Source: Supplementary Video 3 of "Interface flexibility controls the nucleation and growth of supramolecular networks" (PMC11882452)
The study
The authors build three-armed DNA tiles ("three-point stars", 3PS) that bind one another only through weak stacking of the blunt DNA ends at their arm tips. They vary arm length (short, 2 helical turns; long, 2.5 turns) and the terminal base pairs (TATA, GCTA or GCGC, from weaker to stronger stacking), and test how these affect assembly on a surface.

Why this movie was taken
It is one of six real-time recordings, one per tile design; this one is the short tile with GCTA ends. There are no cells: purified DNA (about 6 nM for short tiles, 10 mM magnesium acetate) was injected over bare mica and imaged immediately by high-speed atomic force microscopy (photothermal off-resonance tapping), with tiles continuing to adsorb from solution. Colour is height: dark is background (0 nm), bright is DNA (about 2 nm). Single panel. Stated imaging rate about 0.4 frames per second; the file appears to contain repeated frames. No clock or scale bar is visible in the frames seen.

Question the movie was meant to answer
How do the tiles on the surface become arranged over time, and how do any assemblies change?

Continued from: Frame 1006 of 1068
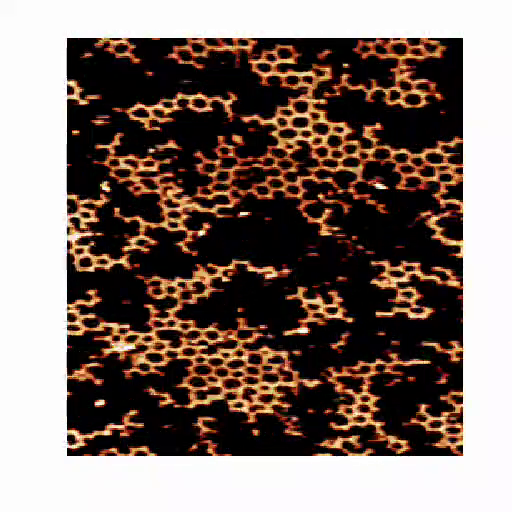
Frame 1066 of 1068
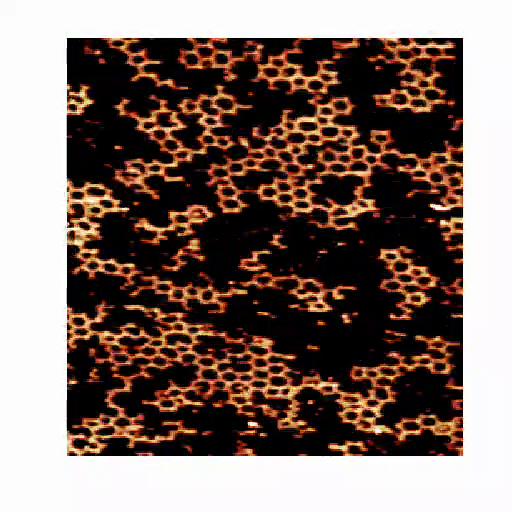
The DNA islands end the movie as a wide, partly connected honeycomb that is still breaking and restacking, so no arrangement has become final. The large central island opened on its left and along its lower side, where a row of rings hung away from the core, then closed most of that gap. It now encloses a wide pore at its lower right and extends through rings toward the upper-left assembly. Its broad junction with the right-edge island parted outright for short spells, three times in all, rejoined each time, and is now a thin link, so wider fronts were less secure than my last note implied.

In the lower band, the right-hand patch stayed dense while its left contact narrowed again and gave way for about one scan; the contact then broadened as the patch itself loosened. Its right end made and lost contact with the lower-right assembly many times and has held it, around an open pore, only through the last few scans. Right of centre, a branched assembly packed into about six fused rings.

Closed rings are at their most numerous, about 150, and DNA coverage is still rising while loose single tiles have thinned out. Rings still fall into smaller and larger sizes in much the same mix as early on, so GCTA stacking lets tiles reposition and sustains large islands, but repair leaves pores and boundaries rather than one perfect lattice.

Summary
Each tile has three arms whose blunt GCTA ends stack weakly on those of its neighbours, so each bond can form and break repeatedly. Magnesium probably holds tiles on mica loosely enough to move. Frames give the order of events; most scans appear to be shown twice, so at 0.4 scans per second the movie would last about 22 minutes.

At frame 1 the surface held mostly single tiles, short chains and one or two closed rings. About ten rings were closed by frame 136, sixteen by 304, thirty by 529, sixty by 682 and 150 by 1066, while DNA coverage rose from about 5% to 31%. Imaging faults at frames 283–301 hid the surface, but a single offset brings the same islands back into register after each fault. Single islands opened, dissolved and re-formed throughout. Two islands merged by 592, the lower band formed after repeated failures by about 647, and the upper and central islands stayed joined from about 831. At frame 1066 the network was still opening and closing, with wide pores and thin links.

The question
The movie answers this largely. Tiles pass from scattered oligomers (frame 1) to rings and small honeycombs (136, 304), then to merged islands (592, 928) and a broad, imperfect honeycomb (1066). Assemblies change by exchanging tiles at rims, docking oligomers, opening and closing rings, and merging. Order is locally reversible but grows overall: the central island packed and opened by frame 502, yet the total number of rings climbed steadily. Neighbours hold rings in place. From frame 307 on, a lone ring is found in the same place one scan later about 40% of the time, a ring in an island of three or more 60–75%, and one surrounded by four or more rings usually about 80%; lone rings also slide, so part of this gap is motion. Beyond three or four rings, further island size adds little. No steady state was reached, and one design cannot show the effect of arm length or end sequence.

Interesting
First, islands grow through docking of chains and ring-bearing arms, and through merging (592, 647, 831), so coalescence may contribute as much as single-tile addition. Narrow links broke and re-formed within a few seconds many times before one filled in with rings. I am confident that docking occurs, but not of its share. Faster scans, or two distinguishable tile batches, could measure it.

Second, bare gaps persist at frame 1066 although coverage is still rising. The pool of single tiles and small oligomers covers about 2% of the surface for most of the movie, then falls to about 1.2%. That fits islands capturing mobile tiles faster than adsorption supplies them, although tiles there may also move too fast to image. Changing scan speed, tile concentration or magnesium would help separate these.

Third, rings come in two sizes throughout, with enclosed areas about 1.6-fold apart, near the 1.5 expected for five- and six-membered rings. The smaller make up more than two in five of the ordinary-sized rings both early and late, while wide pores become more common, so the network does not anneal toward uniform hexagons within this movie. Flexible arms may tolerate odd rings, or merging islands may meet out of register; tip forces may also open rings. I am fairly sure of the two sizes and unsure of the tile numbers. Sharper imaging, ring counts with stiffer arms, and unscanned control areas would test these.

